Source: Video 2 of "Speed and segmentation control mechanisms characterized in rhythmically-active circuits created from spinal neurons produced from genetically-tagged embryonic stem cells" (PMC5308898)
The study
The authors make spinal neuron subtypes from mouse embryonic stem cells carrying fluorescent reporters, purify them by cell sorting, and mix them in set numbers to test how the ratio of excitatory to inhibitory cells affects network activity.

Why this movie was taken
It shows one flat network of 100,000 motor neurons (excitatory; from Hb9:GFP cells) and 10,000 V1 interneurons (inhibitory; from En1:Cre/tdTomato cells), plated on mouse cortical astrocytes and imaged about 14 days later. Activity is spontaneous; no drugs blocking inhibition have been added. The cells are loaded with a calcium indicator dye (the methods name Oregon Green BAPTA-1). Colour is not cell type: it is the change in calcium signal (dF/F) on a scale from black (low) through blue to white (high). Single panel, low-magnification epifluorescence, 128 x 128 pixels. The methods give 20 frames per second; the movie plays at 10x speed. No clock is printed. Scale bar 800 µm.

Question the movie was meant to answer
How is spontaneous calcium activity distributed across the network in space and time?

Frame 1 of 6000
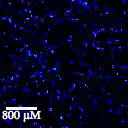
The network is quiet: calcium is near baseline almost everywhere, with only faint, scattered points raised and no region lit as a group. Motor neurons, the excitatory majority, probably excite one another mainly through glutamate, as motoneurones do in the maturing mouse cord (PMC5851534), perhaps with acetylcholine at this immature stage, so a few spontaneously firing cells can recruit their neighbours and build a burst. V1 interneurons, one for every ten motor neurons, release GABA and glycine, which should limit that recruitment if chloride gradients have matured by two weeks. Cortical astrocytes beneath them support survival and synapse formation, and may also take up the dye.

When a neuron fires, voltage-gated channels admit calcium and the indicator brightens; the signal then outlasts the spikes as calcium is cleared, so it reports bursts better than single spikes. One pixel spans about 26 µm, so a bright point may be one soma or several cells plus neurites, of either type.

The experiment asks whether activity under this light inhibition stays local or sweeps through the millimetres-wide network, and how often. The isolated points here could be sparsely firing cells, but baseline noise and compression could produce many of them, so one frame cannot establish firing or synchrony.

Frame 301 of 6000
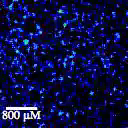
The network has already fired two population bursts, and the spots raised now are the fading remains of the second. At frame 121, 6 s in, calcium is raised over about 80% of the field, strongest in the centre. Half a second earlier only the upper left was slightly raised, so the burst may have begun there. Calcium falls to about a quarter of its peak within 0.5 s and is low by frame 151. At frame 281 a second burst fills the left and centre, most strongly their upper parts, but leaves the right third near baseline; by frame 301 little of it is left.

Motor neurons probably recruit one another through synapses, because astrocyte waves in culture travel at only about 10 to 20 µm/s (PMC5640625), too slow to light millimetres in half a second. The bursts probably end as synapses depress, adaptation builds and V1 cells fire. The second burst's limit on the right could reflect V1 inhibition, sparse connections or a front that died out; a lamp flicker would not spare one side.

One V1 cell per ten motor neurons therefore does not keep all activity local, yet one of the two bursts stays partial. Between them, for about 6 s, only scattered spots appear.

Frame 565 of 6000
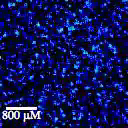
The network fires a travelling burst and then, 3.5 s later, a massive one whose tail is still visible now. After about 7 s of quiet, calcium rises along the left side at frame 461 while the right third stays near baseline. By frame 471 the left has fallen and the centre and right of centre have risen, so the peak of activity moves more than 1.5 mm in 0.5 s, roughly 3 mm/s. Motor neurons on the left probably excited their neighbours, which fired in turn while the left fell silent. Astrocyte waves are far slower.

At frame 531 calcium is raised over about 95% of the field and reaches the top of the scale across the centre and left. The upper right is lowest then, but holds its signal 0.5 s later while the centre loses more than half, so cells there probably fire later. The patchy signal at frame 565, slightly favouring the right, is the end of this burst.

The left side and centre fire strongly again within 3.5 s, so synapses and excitability recover at least that fast after a burst of moderate size. V1 cells did not contain the second burst, whether because their inhibition was too sparse or because their own synapses were depressed.

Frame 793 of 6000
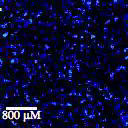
The network falls quiet after its massive burst, with one small regional exception. The tail at frame 565 is near baseline by frame 571, about 2 s after the peak, which fits neurons that stop firing and then clear calcium by pumping and exchange. For the next 5 to 6 s only scattered, changing spots remain.

At frame 691, 8 s after the burst, calcium rises across the upper left and, more weakly, the upper centre, while the right and lower parts stay near baseline; it is gone 0.5 s later. Motor neurons there were probably recruited as a local group but failed to bring in the rest of the network. V1 inhibition, partly depressed synapses or too few excitatory cells firing together could each have stopped the spread. A stronger peak within that half second is possible, but the unlit regions argue that it stayed local.

The upper left also held the strongest part of the burst at frame 281, so cells there may start bursts readily. Activity is low again through frame 793, 4.6 s later. In developing spinal cord, bursts leave synapses depressed and cells less excitable, and something similar probably operates here, but a recovery of seconds is all this interval requires.

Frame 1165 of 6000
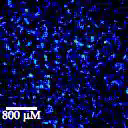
The network fires two massive bursts 9.5 s apart, then a small regional rise and a third, less complete burst. At frames 801 and 991 calcium is raised over about 95% of the field and reaches the top of the scale through the centre and upper left, with the upper right dimmest. Each is near baseline within about 1.5 to 2 s, and the network is quiet between them. Motor neurons probably recruited one another across millimetres within half a second.

Only 2 s after the second massive burst, at frame 1031, calcium rises weakly in the lower centre and is gone by about frame 1051. Cells there took part in the massive burst, so they can fire again within 2 s; the rest of the network does not follow, perhaps because it is still depressed or because V1 cells hold it back.

At frame 1141 a burst covers about three quarters of the field, strongest in the upper left and centre, and the scattered signal at frame 1165 is its tail. It comes 8 s after the massive burst but recruits fewer cells and less calcium, while the earlier pair recruited almost equally. The pause alone therefore probably does not set burst size; where a burst starts and how inhibition is engaged may also matter.

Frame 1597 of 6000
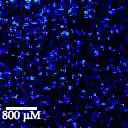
The network keeps firing small regional events, then rests for about 11 s. At frame 1181, 2 s after the burst at frame 1141, calcium rises weakly in the lower centre alone. At frame 1221 a rise spreads through the left, the centre and the lower left, over about a fifth of the field, and at frame 1351 one appears along the left margin only. Each is gone within about 0.5 to 1 s, while the right side stays near baseline throughout.

Motor neurons in the lower centre and left therefore probably ignite local bursts that do not capture the network. The lower centre did the same 2 s after the massive burst at frame 991, which suggests a patch that recovers fast or is easily excited. V1 inhibition could stop the spread, but sparse onward connections or still-depressed neighbours would look the same. In spinal slice cultures, bursts also start from several preferred sites (PMC7198714).

From frame 1371 to 1591 no region lights as a group, and the signal is lowest around frame 1441. At frame 1597 the upper left and upper centre are faintly raised, little above flicker. They may be beginning to fire, but one weak frame does not show it.

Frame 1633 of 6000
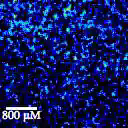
The network fires a strong burst in which nearly all of it takes part. Calcium is low at frame 1597 and by frame 1609, within 0.6 s, it is raised over about 90% of the field, peaking in the centre, upper centre and upper right and weaker along the left and lower margins. Recruitment that fast over millimetres fits runaway recurrent excitation among motor neurons, which the sparse V1 cells did not prevent. It falls short of the three earlier massive bursts overall, but the upper right takes a larger part than it did in those, so bursts do not always favour the same side.

The burst ends almost as fast: by frame 1621 the signal has dropped to about a third, and by frame 1633 most regions are close to, but still above, their resting level. Firing probably stopped within a second as synapses depressed, adaptation grew and V1 cells fired. The upper left keeps the most calcium, although it peaked lower than the centre, so it was probably recruited late or fired for longer there; uniform clearance would leave the centre brightest. The same area was faintly raised before the burst, so its cells may have led, but no wavefront is resolved and this remains a guess.

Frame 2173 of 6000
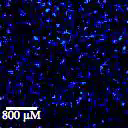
The network bursts twice more, then rests for about 14 s. At frame 1691, only 4 s after the burst at frame 1609, calcium rises over nearly three quarters of the field, strongest in the centre and weaker toward the margins. At frame 1861 a smaller burst fills the upper left and centre, about half of the field, and leaves the right third and lower right much dimmer. Both fall to about a quarter within 0.5 s.

The central motor neurons fire strongly in both the burst at frame 1609 and the one at 1691, so a burst that recruits nearly every cell does not need a long recovery: synapses and excitability return within 4 s, at least enough for a moderate burst. The smaller size of the second could still reflect partial depression, adaptation or lasting V1 inhibition. The burst at frame 1861 resembles the one at frame 281 in place and in its right-hand limit, so the left and upper left may repeatedly start bursts that do not always reach the right.

From frame 1901 to 2173 only scattered, changing spots appear and no region lights as a group. Probably no cluster of cells fired together strongly enough to start recruitment, though depression and V1 inhibition could also raise the threshold.

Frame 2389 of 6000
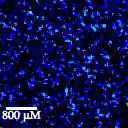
The network leaves its pause with two massive bursts 9 s apart; the weak, patchy signal now is the end of the second. At frame 2181 calcium is raised over about 95% of the field, highest in the centre, upper centre and right, and at frame 2361 it reaches the top of the scale across the centre and left. In both cases the network was quiet at the preceding half second, so recruitment over millimetres takes no more than about 0.5 s. The signal at frames 2209 and 2389 is what remains about 1.4 s after each peak.

The two bursts favour different sides. The first includes the upper right fully, the second less so. Half a second after the second peak, the upper centre and upper right hold more of their signal than the left, so cells there were probably recruited later, as after the burst at frame 531. A front that enters from different sides could explain both.

Motor neurons recruit nearly the whole network again after 9 s with no loss of strength, so 9 s is enough for recovery here. V1 cells, one for every ten motor neurons, contained neither burst, although they may have helped to end both. Between the bursts, from frame 2231 to 2351, only scattered spots appear.

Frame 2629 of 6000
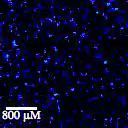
The network clears the calcium left from its massive burst at frame 2361 and then stays quiet for the rest of this interval. The weak, patchy signal at frame 2389 sinks toward its resting level by about frame 2411, 2.5 s after the peak, and drifts slightly lower over the next 2 to 3 s. The steep early fall probably marks the end of firing, and the slow remainder the pumping and exchange that return calcium to rest, perhaps with some neurons still firing out of step.

From frame 2411 to 2629, about 11 s, no region lights as a group at any half second. The few compact spots that brighten are no stronger than the usual flicker, so they could be isolated neurons that fail to recruit neighbours or simply noise.

This pause already exceeds the 9 s that separated the last two massive bursts, and a pause of 3.5 s was enough earlier. Recovery from depression and adaptation is therefore probably complete well before it ends, and the network may be waiting for enough motor neurons to fire together by chance. V1 inhibition could lengthen that wait by silencing the first cells to fire, but nothing here tests it.

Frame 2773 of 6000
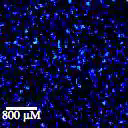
The network bursts twice in quick succession. At frame 2641 calcium is raised over about 85% of the field, strongest in the centre, and at frame 2741, 5 s later, over about 90%, with the top of the scale reached from the upper left through the centre to the lower right. The lower left and the upper right corner are weakest in the second. The network is quiet half a second before each, and each falls to about a quarter within 0.5 s; the scattered calcium at frame 2773 is the last of the second burst.

The central motor neurons take part strongly both times, and the second burst is, as sampled, the stronger of the two. A 5 s gap therefore leaves enough transmitter release and excitability for a larger burst to follow, so depression from the first was probably mostly gone or outweighed by a better start. V1 inhibition and adaptation probably help to end each burst without preventing the next.

The pair follows about 14 s of quiet, and close pairs of widespread bursts have occurred before (frames 461 and 531, 1609 and 1691), so bursts may cluster loosely. The order of strong and weak varies, which argues against a simple rule in which each burst exhausts the network.

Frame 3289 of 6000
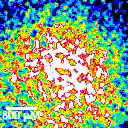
The network fires two one-sided bursts and then a massive one. At frame 2981 calcium rises over the left side and upper left, about a third of the field, while the right stays near baseline. At frame 3221 a weaker rise occupies mainly the upper left. Each is gone within about a second. At frame 3281 the network is quiet, and by frame 3289, at most 0.5 s later, calcium is high across about 85% of the field, at the top of the scale in the centre and lower centre and falling off toward the upper margin and right edge.

The left and upper left have now produced several limited bursts, so motor neurons there are probably easily recruited, while V1 inhibition, sparse connections or too few active cells stop the spread to the right. The massive burst follows the last of these by only 3.5 s, so neither a long quiet spell nor full rest of the network is needed beforehand. It is strongest elsewhere, in the centre and lower half, so it may have started from a different group.

Astrocyte waves in culture move at about 10 to 20 µm/s (PMC5640625), far too slow for this. The dim upper margin and upper right may hold cells that have yet to be recruited. Dimmer islands within the peak may hold fewer responding cells, or clumps whose high resting fluorescence lowers dF/F.

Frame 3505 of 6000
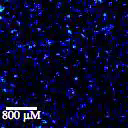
The network passes its massive burst to the upper right and then shuts it down. Between frames 3289 and 3301 calcium in the upper right doubles while the centre falls by nearly half and the lower half by more, so activity spreads from the centre and lower half toward the region that was dim at first. Cells there were recruited roughly half a second late, as expected if motor neurons excite their neighbours in turn across millimetres. By frame 3325, 1.8 s after frame 3289, only weak, scattered spots remain, slightly denser in the upper right, which fired last.

A loss this fast suits neurons that stop firing better than astrocytes, whose calcium waves in culture last tens of seconds (PMC5640625). Synaptic depression, adaptation and V1 inhibition probably end the burst together, each region falling silent soon after it fires.

The network then stays quiet through frame 3505, with no regional rise at any half second and the lowest signal around frame 3421. Depressed synapses and reduced excitability could hold it there at first, but shorter pauses were enough before, so the later part probably reflects a wait for enough cells to fire together. A few spots at frame 3505, mainly in the upper half, are too few to show recruitment.

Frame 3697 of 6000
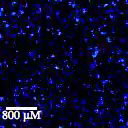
The network produces one moderate, widespread burst and then falls quiet again. At frame 3521, 11.5 s after the massive burst, calcium is raised over about 70% of the field, strongest in the centre and through the left and upper left, and weaker at the upper right and lower margins. It falls to about a quarter within 0.5 s, and the multiplied spots at frame 3537 are its tail; the field is quiet by about frame 3541. The few spots at frame 3505 lay mostly in the upper half and along the left margin, and do not mark an obvious starting point.

Motor neurons could again recruit distant partners, but with less calcium per region than in the massive burst. Partly depressed synapses are not a sufficient reason, because massive bursts have followed one another after 9 to 10 s; V1 inhibition, adaptation or a weaker starting group may have kept this one smaller. The true peak could also fall between moments half a second apart.

From frame 3551 to 3697, about 7 s, only scattered, changing spots remain and no region rises as a group. A compact group right of centre at frame 3697 may be a few neighbouring cells firing without wider recruitment, though it is no brighter than ordinary flicker.

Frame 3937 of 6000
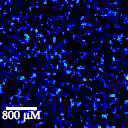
The network fires a massive burst and, 10 s later, a travelling one that is fading now. At frame 3711 calcium is raised over about 90% of the field and reaches the top of the scale from the upper left through the centre; the raised spots at frame 3737 are its tail. From frame 3751 to 3901, about 8 s, no region lights as a group.

At frame 3911 calcium then rises in the lower centre and centre while the upper half stays close to rest. By frame 3921 the upper left, upper centre and left are bright and the lower centre has lost about half of its signal. The burst therefore moves upward by more than a millimetre in half a second, with motor neurons in the lower centre probably recruiting those beyond them and then falling silent. The lower centre also produced the small local rises at frames 1031 and 1181, so it is probably one of several starting sites, as in spinal slice cultures (PMC7198714). The right side and upper right join only weakly.

Starting sites thus differ between bursts: this one begins below, the one at frame 461 on the left. Where V1 inhibition or local wiring lets the front pass may decide whether such a start grows or dies out. The signal at frame 3937 is what remains 0.8 s after the peak.

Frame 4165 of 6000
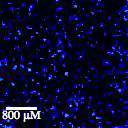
The network clears the last of its travelling burst and then stays quiet, with no regional recruitment at any half second. Most of the spots raised at frame 3937 have dimmed by about frame 3951, so the neurons involved probably stopped firing soon after the burst peaked and then cleared their calcium. Only scattered, changing spots remain through frame 4165, about 11 s.

A few compact spots brighten and vanish in this time. They could be neighbouring neurons that fire without bringing in partners, because V1 cells inhibit them or because too few excitatory cells fire together, but they are no stronger than the usual flicker, so noise could account for them.

The last three widespread bursts were about 10 s apart (frames 3521, 3711 and 3911), which would predict another near frame 4115, yet the network is quiet then and for 2.5 s afterwards. This weakens the case for a regular rhythm. A loose one, in which recovery permits the next burst and chance or inhibition sets its moment, remains possible, since earlier pauses between events ranged from 2 to 16 s.

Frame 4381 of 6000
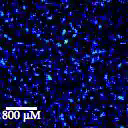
The network fires one of its largest bursts, rests, and then fires a second, smaller one whose tail is visible now. At frame 4181 calcium is raised over about 96% of the field and reaches the top of the scale across the centre and upper half; unlike several earlier massive bursts, this one includes the upper right strongly. The raised signal at frame 4201 is its tail, 1 s after the peak. Motor neurons probably drove it by exciting one another, and V1 cells did not contain it.

Activity is sparse from frame 4221 to 4341, with no regional rise. At frame 4351, 8.5 s after the first, a burst covers about 80% of the field, strongest in the centre and upper centre and weaker at the upper right and lower margins. It falls to about a quarter within 0.5 s, and the patchy signal at frame 4381 is what is left of it.

The second burst recruits less of the network and less calcium per region. Partial depression or adaptation could explain this, but massive bursts 9 to 9.5 s apart have been equally strong before, so the starting site or the V1 inhibition engaged may matter as much. The first came 13 s after the burst it followed and the second after 8.5 s, so the spacing stays loose.

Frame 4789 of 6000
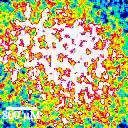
The network fires a burst confined to its left side and then, 10.5 s later, a massive one. The tail at frame 4381 is gone within about a second, and the network stays quiet until frame 4571. At frame 4581 calcium rises along the left side, over about a fifth of the field, grading down to quiet on the right. Half a second later the left has lost most of it and the upper right is faintly raised. Motor neurons on the left probably recruited neighbours until V1 inhibition or sparse connections stopped the spread; the faint upper right signal could be a weakened front or separate firing there.

The left has now produced limited bursts several times (frames 1351, 2981 and 4581) and began the travelling burst at frame 461, so it probably holds cells that start activity readily.

At frame 4789, calcium is raised over about 95% of the field. The centre and upper left reach the top of the scale, while the upper right corner stays dim, as in several earlier massive bursts, which suggests sparser or later-joining cells there. The left side rejoins strongly 10.5 s after its own burst. Widespread bursts are now 22 s apart, longer than most, although the local event shows that at least part of the network could fire in between.

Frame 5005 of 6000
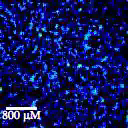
The network shuts down its massive burst, rests, and then fires another whose tail is visible now. From frame 4791 calcium falls to less than a third within 0.5 s and is near its resting level by about frame 4825. The remaining signal is almost even across the field, so it gives no sign that one side fired later this time.

From frame 4841 to 4971, about 7 s, no region lights as a group. Depressed synapses and adaptation may limit recruitment at first, but the network is clearly ready again soon after: at frame 4981, 9.5 s after the last peak, calcium is raised over about 90% of the field, strongest in the centre and upper centre and reaching the top of the scale in places, with the upper right and lower left weaker. The spots spread over most of the field at frame 5005 are what remains 1.2 s later.

The second burst recruits almost as much of the network as the first with somewhat less calcium, so about 9 s is again enough for near-complete recovery. Motor neurons probably drive both by recurrent excitation, and V1 cells may help to end them but do not prevent them.

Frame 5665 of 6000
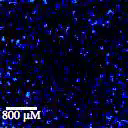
The network fires a run of small regional events and otherwise stays quiet. At frame 5031, 2.5 s after the widespread burst at frame 4981, calcium rises in the lower centre, and at frame 5101 it rises again there and in the centre, more strongly, over about a quarter of the field. The signal at frame 5115 is the end of this second event. At frame 5191 a faint rise favours the upper left, and at frame 5501 the left side and lower left light up while the right stays at rest. Each is gone within about 1 s.

Motor neurons in the lower centre have now fired locally 2 to 2.5 s after three widespread bursts (frames 991, 1141 and 4981), so they recover quickly or are easily excited. These regional starts stay local for more than 30 s, although the lower centre launched a travelling burst at frame 3911. V1 inhibition, depressed neighbours or too few active cells could each hold them back, and the movie cannot tell these apart.

Long gaps without even a local event remain, about 15 s before frame 5501 and 8 s after it. Through frame 5665 only scattered spots appear, too weak and too evenly spread to show that any region is suppressed.

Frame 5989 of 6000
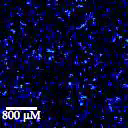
The network ends its long run of local activity with two widespread bursts 9.5 s apart. At frame 5681 calcium is raised over about 93% of the field, strongest in the centre, upper centre and upper right. It drops steeply, but at frame 5701 the lower left and lower centre are still raised, or raised again, so cells there probably joined late or fired twice. The faint signal at frame 5719 is the end of this burst.

At frame 5831 calcium rises weakly in the centre and lower centre and returns to rest by frame 5861. The second burst appears abruptly at frame 5871, over about 90% of the field, strongest in the centre and left with the upper right dimmer; frame 5881 shows it already falling. The weak rise 2 s earlier may have been a failed start, but no steady build-up links them. By frame 5989 only scattered spots remain.

Overall, activity is intermittent, from local groups to network-wide bursts at irregular intervals. The left, upper left and lower centre repeatedly fire alone, and some bursts travel. One V1 cell per ten motor neurons does not prevent network-wide bursts, but without blocking inhibition, this movie cannot show how much V1 cells limit them.

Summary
The network alternates between quiet and brief collective bursts for about 300 s (timed at 20 frames per second). Followed every half second, it fires about 37 events: 16 raise calcium over 80 to 96% of the field, 8 over roughly half to 80%, and 13 stay regional. Motor neurons probably recruit one another through recurrent excitation; synaptic depression, adaptation and V1 inhibition probably then stop them. Recruitment takes 0.5 s or less, and calcium is near rest 1 to 2 s after the peak. Astrocyte waves in culture travel at about 10 to 20 µm/s (PMC5640625), far too slow.

The most extensive bursts come at 26.5, 40, 49.5, 109, 118, 209 and 239.5 s. Two bursts visibly travel, from the left toward the right at 23 s and from the lower centre upward at 195.5 s, at millimetres per second. In the burst at 164 s the upper right follows about 0.5 s later. A last widespread burst comes at 293.5 s.

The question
Spontaneous activity is intermittent in time and graded in space: regional events (frames 691, 1221, 2981, 4581, 5101, 5501), partial bursts (281, 1691, 1861, 3521), travelling bursts (461, 3911) and near-global bursts (531, 991, 2361, 4181, 4791), separated by quiet. Events are 2 to 16 s apart (median 8.5 s) and the 16 widest 5 to 35 s, without a fixed rhythm. Event size shows no clear dependence on the preceding pause.

The movie answers the question well at half-second resolution, although exact peaks and most starting sites are unresolved. It cannot identify the active cell type or, alone, measure inhibition. The companion recording of the same network under strychnine and picrotoxin helps: there 16 bursts nearly all fill the field, in close groups separated by about 29 to 44 s, with only one clear partial rise. Inhibition therefore probably limits spread and breaks up synchrony here, though colour scales may differ between the recordings.

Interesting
1. The upper right is dim in many massive bursts (frames 531, 801, 991, 2361, 4791) and lags in some (531, 2361, 3291), but joins strongly in others (1611, 4181, 5681). It still lags in several bursts with inhibition blocked, so V1 cells are unlikely to be the only cause; it may lie far from the usual starting sites. Confidence is moderate. Map onset times in every frame, then compare with cell density and synapse staining.

2. Regional events recur in the left, upper left and lower centre. In spinal slice cultures bursts also start from several preferred sites (PMC7198714). These may be starting sites whose spread V1 inhibition, patchy wiring or uneven recovery stops. I am fairly sure of the pattern, less of the cause. Silence V1 cells alone and see whether local events become global.

3. Recovery is fast: the centre bursts strongly again after 3 to 5 s, and the lower centre fires locally 2 to 2.5 s after three widespread bursts. Pauses of 10 s or more probably reflect a wait for enough cells to fire together. Confidence is moderate. Trigger paired bursts with channelrhodopsin in motor neurons at varied intervals while patch-recording synaptic currents and excitability.

